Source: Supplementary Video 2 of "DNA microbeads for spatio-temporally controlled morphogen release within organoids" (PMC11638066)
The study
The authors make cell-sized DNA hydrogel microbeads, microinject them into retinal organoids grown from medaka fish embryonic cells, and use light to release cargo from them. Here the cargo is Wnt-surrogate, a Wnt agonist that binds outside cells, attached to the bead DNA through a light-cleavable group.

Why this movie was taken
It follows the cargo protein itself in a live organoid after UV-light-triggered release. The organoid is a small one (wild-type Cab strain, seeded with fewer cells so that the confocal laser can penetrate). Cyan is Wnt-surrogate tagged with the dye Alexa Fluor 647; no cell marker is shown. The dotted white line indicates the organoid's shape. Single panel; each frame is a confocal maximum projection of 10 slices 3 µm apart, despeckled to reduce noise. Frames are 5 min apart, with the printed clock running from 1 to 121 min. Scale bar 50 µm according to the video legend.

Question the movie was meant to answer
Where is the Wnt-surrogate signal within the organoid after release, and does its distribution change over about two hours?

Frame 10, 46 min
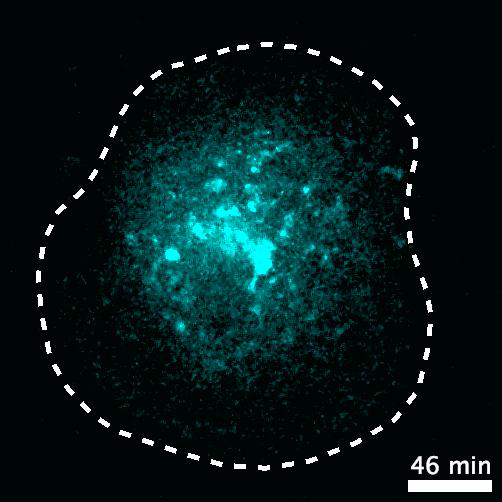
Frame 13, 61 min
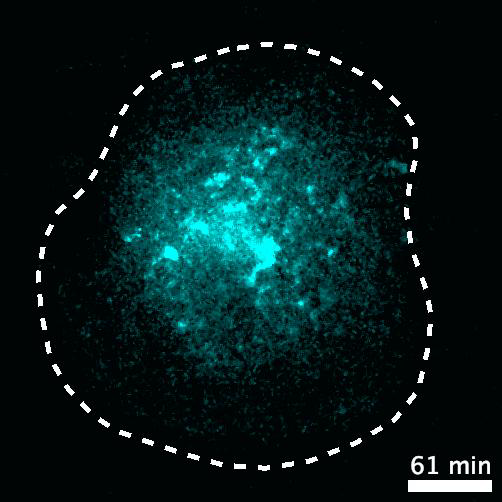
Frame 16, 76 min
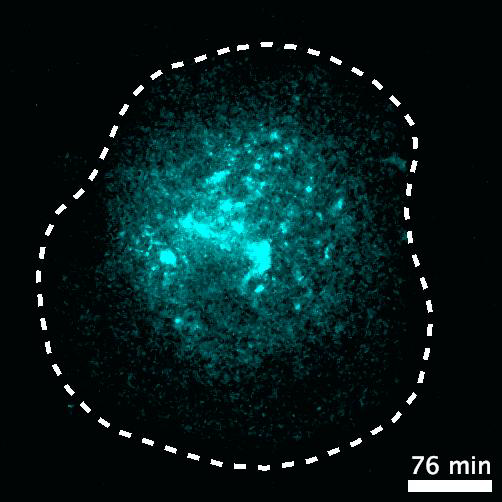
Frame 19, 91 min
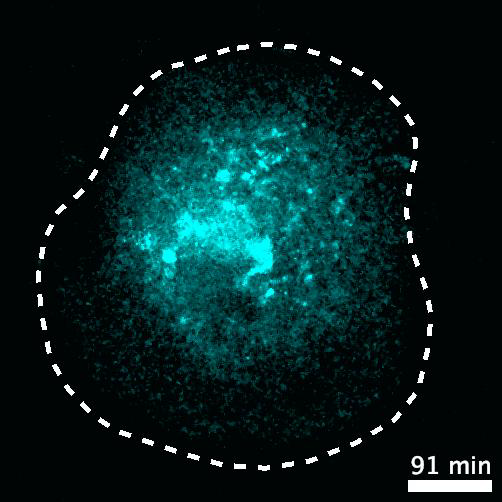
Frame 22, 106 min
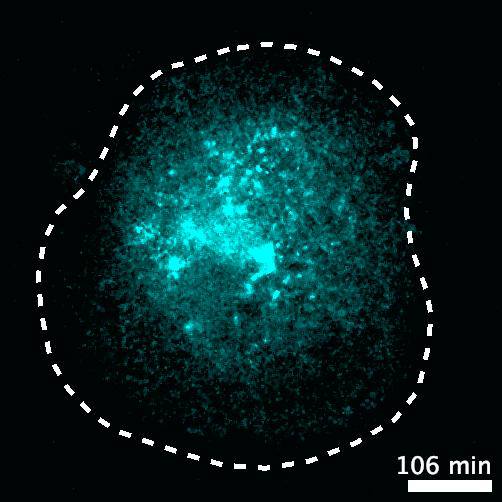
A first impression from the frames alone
Released Wnt-surrogate stops at a sharp, concave border, as if tissue or a cavity about 40-50 µm wide largely excludes it. Seen: from about 46 min, and most clearly at 86-121 min, the bright zone ends abruptly along an arch running from the deposit to the cell-sized body. The tissue just under the arch is dimmer than tissue at similar distance on the other side of the source, and the border stays in place while outer tissue keeps filling. A freely spreading protein should give a smooth fall-off, not a step next to its brightest zone. Inference: the arch could be the face of an epithelial rosette or vesicle sealed by junctions, a lumen that dilutes protein, a domain with few Wnt receptors, or a space occupied by spent bead gel. In retinal neuroepithelium, apical junctions are known to restrict movement between cells. Because this is a maximum projection, a bright layer overlapping dim tissue at another depth could also produce the edge.

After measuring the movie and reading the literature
Released Wnt protein forms a patch with sharp edge
In one fish retinal organoid, a Wnt-like protein released from gel beads forms a bright patch with a steep lower edge, but the dimmer area beyond the edge also slowly fills, so the movie does not show a barrier.

The tests that would decide this finding cannot be run: the original slices, a membrane or junction label, a bead label and an inert tracer are not available. What follows is one edge in one organoid.

The edge is real. After release of the Wnt agonist, a bright patch forms beside the bead deposit, and its lower border is concave and steep. In the last 40 minutes the signal just above is about 2.3-2.5 times that just below, and odd and even frames place the border alike. Drift and repeated frames do not explain it. Strip by strip, the late edge is 9-12 µm wide in four of four strips along the arch's centre.

The reading as a region that largely excludes the protein is not supported. The pocket's middle rises from 37 to 89 and its lower part from 19 to 76. By the end it is brighter than the mean tissue in the same distance band, though dimmer than the left. Steep drops also occur elsewhere around the patch.

Some measurements favour a boundary. The pocket fills slowly: its fold rise is at the 11th percentile of similarly bright discs, partly because it started brighter. In six of ten strips the tissue just under the arch stays below what isotropic blurring of the early plume predicts. A leaky boundary is therefore possible.

I first thought that the whole edge sharpened with time, as accumulation would make it. Taken apart, clear sharpening holds in three of ten strips, where the patch extends left; one strip was sharp from the start, and two move downwards. Clipping does not explain the three. Retention in the patch remains my best reading, at about 45%, because the plume leans that way from the first frames and the authors attribute slow, punctate Wnt spread to binding. It is an inference.

The pocket is also the smoothest area of its brightness: no control was smoother in any of 16 non-overlapping grids, but each grid holds only 2-9 discs. Supplementary Fig. 13 shows a loaded body becoming a smooth, dimmer disc, so gel or a cell-poor space is a rival. Yet this pocket was dim at one minute, and the authors' bead region is the deposit. Out-of-focus light would also look smooth, and projection through about 27 µm could create the edge.

Fig. 3e shows the arch without comment, and Fig. 3g averages it away. The models assume smooth gradients. Junctional sealing is known in the mouse embryo, where dye did not enter the epiblast; here the dim side fills. Neither other movie repeats the edge.

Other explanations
1) Spent or unlabelled gel, or a cell-poor space, under the arch (about 25%). For: smoothest pocket (0 of 2-9 non-overlapping controls smoother in 16 of 16 grids); slow filling; Supplementary Fig. 13's loaded body becomes a smooth, dimmer disc ringed by puncta; beads stay intact. Against: the pocket was dim at the start (37-59), whereas a loaded bead is brightest at 1 min; the authors place the bead at the deposit. Out-of-focus light is also smooth.
2) Maximum-projection overlap of a bright layer with dim tissue (about 24%). For: 27 µm slab; mean signal rises 12.6 to 29.3, so light enters the slab or release continues. Against: nothing decisive, slices not available.
3) Epithelium or lumen sealed by junctions (about 5%). For: lumens exist at day 2; slow filling and the below-null strip are what a leaky partial barrier would give. Against: injection at late day 1 as neuroepithelium begins; filling; no internal rosette visible in Video 1, a different organoid.
4) Drift, repeated frames or saturation as main cause (about 1%): against, checks.

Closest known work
Nearest: PMC11638066 (source, opened in passages): same organoid, punctate, slow, side-restricted Wnt spread. Left as new: the steep stationary lower edge, described in none of the passages read, in one organoid.
PMC7371957 (opened in passages): Wnt8 held in heparan sulfate clusters in Xenopus. Same: patchy retention. Differs: clusters on cell surfaces, not a patch tens of µm wide.
PMC6778081 (opened in passages): mouse embryo junctions divide the BMP space, and injected fluorescein did not enter the epiblast. Nearest case of the proposed barrier; differs in that the dim side here fills.
PMC8275126 (opened in passages): medaka organoids have lumens at day 2; no ligand imaging in the passages read.
Not opened, listing only: PMC7766968, PMC7725503.

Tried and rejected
Rejected: drift and repeated frames; clipping as the source of sharpening; large exclusion; an edge unique to the arch; isotropic spread as a full account. Withdrawn from my first draft: that the whole edge sharpens and stays fixed. That was a pooled fit; strip by strip it holds for 3 of 10, and two strips move. Not accepted: smoothness as proof of gel, since blur gives the same. Video 1 fronts are lopsided early but even out by about 13-25 min. Two disc scripts failed on a mask error and were corrected in a check.

